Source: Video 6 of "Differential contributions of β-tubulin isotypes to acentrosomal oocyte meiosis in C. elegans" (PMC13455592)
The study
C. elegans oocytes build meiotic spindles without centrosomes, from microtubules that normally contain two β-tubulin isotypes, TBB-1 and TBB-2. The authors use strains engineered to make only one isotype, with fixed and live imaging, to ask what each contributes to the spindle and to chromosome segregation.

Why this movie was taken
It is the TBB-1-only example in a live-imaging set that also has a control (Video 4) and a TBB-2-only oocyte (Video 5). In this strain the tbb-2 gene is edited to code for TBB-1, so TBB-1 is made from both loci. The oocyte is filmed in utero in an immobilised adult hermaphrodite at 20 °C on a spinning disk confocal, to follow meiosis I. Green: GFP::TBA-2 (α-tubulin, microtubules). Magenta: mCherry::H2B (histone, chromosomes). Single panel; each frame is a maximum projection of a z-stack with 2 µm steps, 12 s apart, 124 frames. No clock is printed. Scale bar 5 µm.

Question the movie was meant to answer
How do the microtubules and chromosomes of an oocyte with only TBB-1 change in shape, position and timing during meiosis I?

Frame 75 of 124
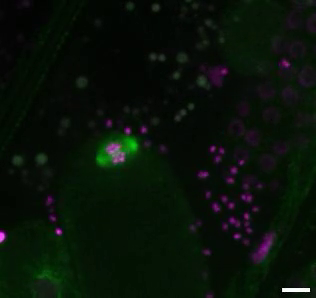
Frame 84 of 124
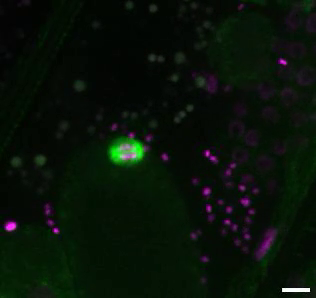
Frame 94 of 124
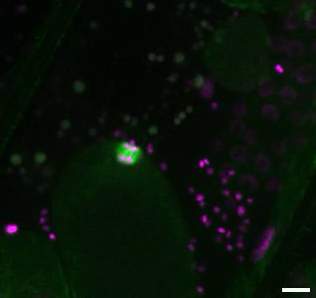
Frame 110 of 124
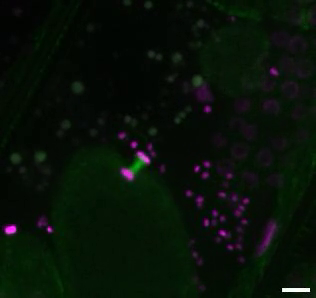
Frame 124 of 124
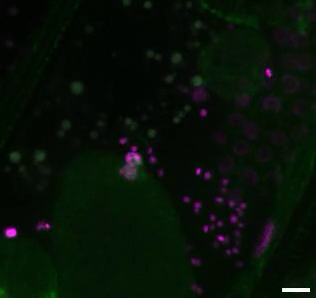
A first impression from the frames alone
The central array parts in its middle, leaving tufts that lie off the line joining the sets. The tubulin rod thins to a thread (frame 116), and by frame 120 only a tuft remains on the facing side of each set, while the sets are still far apart. The two tufts do not lie on the straight line between the sets. Both sit on the same side of it, as if the thread had kinked before its middle was lost. According to the earlier summary, the control and TBB-2-only rods stay continuous until the sets draw together. Inference: TBB-1-only midzone microtubules may be less stable or less well crosslinked under bending or ring constriction. They could buckle and break, which would be an isotype-specific weakness late in anaphase. The alternative is a rod bent between z-planes that are 2 µm apart.

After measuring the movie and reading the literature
Spindle rod thins and parts before chromosomes regroup
In one of one filmed worm egg cell making only TBB-1 tubulin, the microtubule rod between the two separated chromosome sets thins to almost nothing over about a minute while the sets are still about 6 µm apart, which did not happen in the single control or the single TBB-2-only film; the timing fits ordinary polar-body pinching, and one cell cannot show an effect of tubulin type.

At the end of meiosis I the worm oocyte has two chromosome sets joined by a rod of microtubules, and a contractile ring must close across it to release the polar body. The first reader saw the rod part in its middle in a TBB-1-only oocyte and suspected a weak midzone. No ring or membrane marker, raw z-plane or second TBB-1-only film is available, so cause and isotype dependence could not be tested.

The near-loss of the middle is real, in one of one TBB-1-only oocyte. In Video 6 the rod narrows from frame 113, is a thread at 116-118, and from 119 only tufts are evident. The weakest link falls from 92% of the weaker end at frame 115 to 19% at 120-121, with the sets about 5-6 µm apart. Background is steady. The remaining neck is still above a random-cytoplasm null, so a faint bridge is possible; and tubulin beside the inner set dips at 118 and rises again, so tilt or focus may exaggerate the gap.

The tufts lie to one side of the line joining the sets, but that is ordinary: intact control and TBB-2-only rods bow as far. In those films (one oocyte each) the weakest link stays at about 70% or more of the ends until the sets draw together. The TBB-2-only oocyte then also shows two separate tufts, after the sets met. What differs is timing and distance.

The simplest account is normal ring closure. The authors state that the ring bends the spindle after maximum separation and that extrusion ends meiosis I. Their Fig. 7A "End of MI" panel shows these tufts, without comment in the passages read. Earlier work places constriction between the sets. Against it, the waist begins nearer the inner set, and the other genotypes' panels keep a visible rod.

An isotype weakness remains possible. TBB-1-only spindles bend and splay in metaphase arrest, though the GFP tag may contribute, and doubly losing crosslinkers breaks anaphase rods. Against it, time from maximum separation to end of meiosis I does not differ among genotypes, another TBB-1-only spindle is continuous at 240 s, and the authors argue for robust crosslinking.

Verdict: observation confirmed, bending ordinary, isotype claim untested. Blind scoring of rod continuity across many films would settle it.

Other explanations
1. TBB-1-specific weakness of the midzone (reader's idea). Probability about 0.15. For: neck/end 0.19 here against at least 0.70 in control f138-150 and at least 0.72 in TBB-2-only f100-120; bent and splayed TBB-1-only spindles in metaphase arrest, with GFP::TBA-2 possibly contributing. Against: 1 oocyte per genotype; the paper's other illustrated TBB-1-only oocyte has a thin but continuous rod at 240 s, though perhaps before pinching; time from max separation to end of MI does not differ among genotypes; authors infer robust crosslinking in TBB-1-only anaphase.
2. Tilted rod, focus change or rod between 2 µm planes, exaggerating the gap. Probability about 0.15. For: coarse steps, manual refocusing, dimming of one set and a dip then rise of inner-half tubulin around f118. Against: stacks are described as containing the entire oocyte; both ends stay bright; the neck keeps falling over about 6 frames.
3. Variable timing of midzone disassembly without cutting. Probability about 0.1. For: wild-type late-anaphase spindles have 1306-1511 microtubules against 7011 in early anaphase. Against: loss is strongest at a waist.
Rival 1 and the best explanation could act together.

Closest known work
PMC10775986 (opened in passages), the nearest: double loss of BMK-1 with SPD-1 or KLP-19 makes anaphase B spindles bend or break in the middle; myosin loss reduces bending. Same: breaking oocyte anaphase rod. Differs: crosslinker loss, faster elongation, polar body errors; TBB-1-only is not faster than control over the first 150 s. What is left as new: only a possible earlier parting in TBB-1-only, on 1 oocyte.
PMC7571700 (opened in passages): ring passes one set and constricts between the sets; MEI-1 loss impairs constriction. No isotype test.
PMC10569601 (opened in passages): ring constricts between separating chromosomes.
PMC8225387 (opened in passages): microtubule number falls in wild-type late anaphase.
PMC13455592 (source, opened): isotype strains; structural failure reported in metaphase arrest.
One isotype search returned no title or opening reporting anaphase breakage by isotype.

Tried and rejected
Straight-line profiles were rejected for strongly bent rods, which reach the edge of the sampling window; replaced by the connectivity neck. General fading and repeated frames were rejected. Defocus as the sole cause is disfavoured, not excluded. Off-axis tufts as a TBB-1 feature were rejected: intact rods in both other movies lie as far off-axis. Two separate tufts as unique to TBB-1 were rejected: Video 5 shows them later. Complete loss of the middle was not accepted.

